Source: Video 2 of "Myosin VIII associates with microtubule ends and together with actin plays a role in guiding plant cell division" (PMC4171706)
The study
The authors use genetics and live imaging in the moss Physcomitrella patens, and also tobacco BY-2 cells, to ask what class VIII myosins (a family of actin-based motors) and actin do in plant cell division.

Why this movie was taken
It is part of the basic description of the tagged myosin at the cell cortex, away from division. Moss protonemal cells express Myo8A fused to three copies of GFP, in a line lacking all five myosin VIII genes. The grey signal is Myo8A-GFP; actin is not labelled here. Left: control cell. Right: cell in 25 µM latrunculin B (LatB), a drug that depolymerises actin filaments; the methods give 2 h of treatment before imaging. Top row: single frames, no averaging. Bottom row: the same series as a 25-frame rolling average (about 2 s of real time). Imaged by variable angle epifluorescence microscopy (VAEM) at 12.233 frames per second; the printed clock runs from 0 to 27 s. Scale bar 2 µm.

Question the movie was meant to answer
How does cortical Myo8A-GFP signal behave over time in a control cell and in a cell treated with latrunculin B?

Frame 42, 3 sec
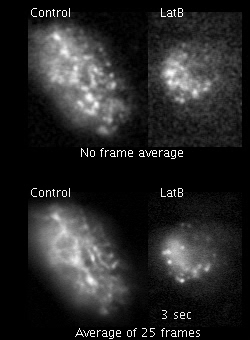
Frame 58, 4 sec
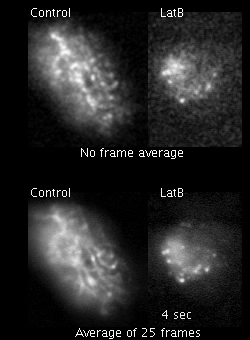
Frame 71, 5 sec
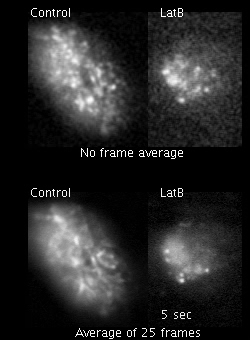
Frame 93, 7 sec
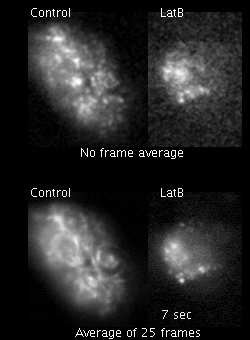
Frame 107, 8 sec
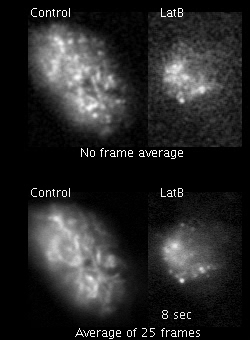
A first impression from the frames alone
A Myo8A-lined path hooks, closes into a loop, narrows and ends as a compact patch. Seen: in the averages a hooked strand at about 3 s curls into a nearly closed loop by 4-5 s, forms a tighter ring at 5-7 s, and becomes a compact patch beside a short rod by 8 s. Raw frames outline the hook and ring more than once, so the shape is not only made by averaging. Established: filaments driven by surface-bound myosins in gliding assays can bend into loops and spirals when an end is pinned, and actin rings occur in some plant cells. Inference: Myo8A may be more than a passenger here; anchored motors could curl and collapse a pinned cortical filament. An organelle leaving the loop, filament disassembly, or loss of focus could give the same order of shapes. The notes describe the steps but do not treat them as one directed event.

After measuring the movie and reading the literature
A glowing loop tightens to a spot once
Once, in one moss cell, moving myosin dots outline a hook, then a ring just over one micrometre wide, then a patch that scatters, but bright patches also open into rings in the same cell, so this looks like ordinary remodelling of the cortex rather than a directed collapse.

The first reader saw something real, once. At the flank of one control cell, Myo8A puncta outline a hook, then a small ring, then a compact patch. The test that matters most for the proposed cause came out against it: in this cell loops open about as often as they close.

The lower panel is a forward average, each frame holding the next two seconds, so I rebuilt the sequence from short raw averages and single frames. The arc is continuous in raw frames 47 and 65. The ring has a fitted radius of about 0.7 µm at raw 49-66 and 0.5 µm at 85-96. The radial peak reaches the centre by raw 97-108, and the patch is gone by 145-156. Drift, bleaching and focus do not explain it.

Several measurements weaken the picture of a directed collapse. A spot already stood at the site in the first second, and parts of the hook and strand were there from the start. The narrowing is not smooth, the ring's centre shifts by about 4 pixels, and the overall spread of brightness hardly changes. Local signal rises as the ring closes, then stays nearly level while it tightens.

The same cell also shows the opposite order. A V-shaped patch opens into a ring still present at the end, and another site goes from patch to ring to patch. A search of the whole cell gave 55 candidate ring-then-patch and 52 patch-then-ring sequences, and the target scored the same both ways. All eight scrambled movies gave more forward candidates than the real one. The search recognised direction in eight of eight artificial rings, though all of these scored above the target, so it is less sure for faint natural rings.

What the path is made of and what moves it are untested. Actin is not labelled here. In Video 1, where it is, bundles are straight and fairly stable. None of these files pairs loops with motor-dead myosin, myosin loss or an organelle marker.

The passages and figures I opened report motion on actin and its loss in latrunculin, and show one average of this cell; loops are not described. Plant actin rings are known, as is motor-driven buckling or compaction of actin.

My reading: one orderly looking event among many reversible rearrangements of a busy cortex. Two-colour imaging of Myo8A and actin in many cells, counting loops in both directions, would settle it.

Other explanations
1. Myosin-driven curling and collapse of a pinned filament or bundle (about 12%). For: hook first, inward movement, little signal lost on tightening. Against: actin unlabelled, no pinned end identified, no motor perturbation, no preferred direction. Other motors (class XI) would serve equally well.
2. Organelle or vacuole strand passing under or out of the loop (about 15%). For: a persistent dark hole sits nearby at (88,82) throughout. Against: the ring interior fills rather than moving off; no organelle marker, so not tested directly.
3. Focus or illumination-depth change (about 5%). Against: neighbouring structures stay sharp, cell brightness is stable, drift below 0.5 px.
4. Rolling-average artefact (under 3%). Against: short raw averages and single frames show the arc and ring.

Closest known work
Nearest opened: PMC12867714. Chara myosin XI curls actin into stable rotating rings in vitro; it states that ring-like 'acquosomes' are reported in Arabidopsis, BY-2, zinnia and characean algae, and cites mobile, unwinding F-actin rings in Arabidopsis pollen. Same: plant actin rings, some of which open. Differs: stable rotation, myosin XI, no collapse to a patch.
PMC4883927 (that pollen paper): not available, known only from its title.
PMC3953408 (opened): circular F-actin bundles in Arabidopsis root hairs on which mitochondria turn round. Same: curved tracks carrying traffic. Differs: larger, longer lived.
PMC3545444 (opened): myosin filaments buckle, break and compact membrane-bound actin into foci in vitro. Same end shape; different motor, much slower.
PMC9678364 (opened): raised myosin II activity collapses T-cell actin rings. Same order; different system.
PMC13280191 (opened): cites Cai et al. 2014 for myosin XI causing filament buckling in plant cells; that primary paper was not opened.
Left as new: one few-second ring-to-patch sequence outlined by Myo8A in one moss cell, mechanism unknown.

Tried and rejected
Rolling-average artefact: rejected with short raw averages and single frames. Drift: first test spoiled by the burned-in label, redone without it. Second moment as a size measure: hardly changes, because neighbouring strands are included; counted as weak evidence against condensation. Ring fits reach the edge of the centre search after raw 90, so later radii are not used. First detector run was dominated by a fixed dark hole; repeated with it masked, but the surrogates were not re-run with the mask. Lifeact rings in Video 1: none seen. Literature searches: 15, 16, 17, 21, 22, 24, 25, 29, 30, 35.

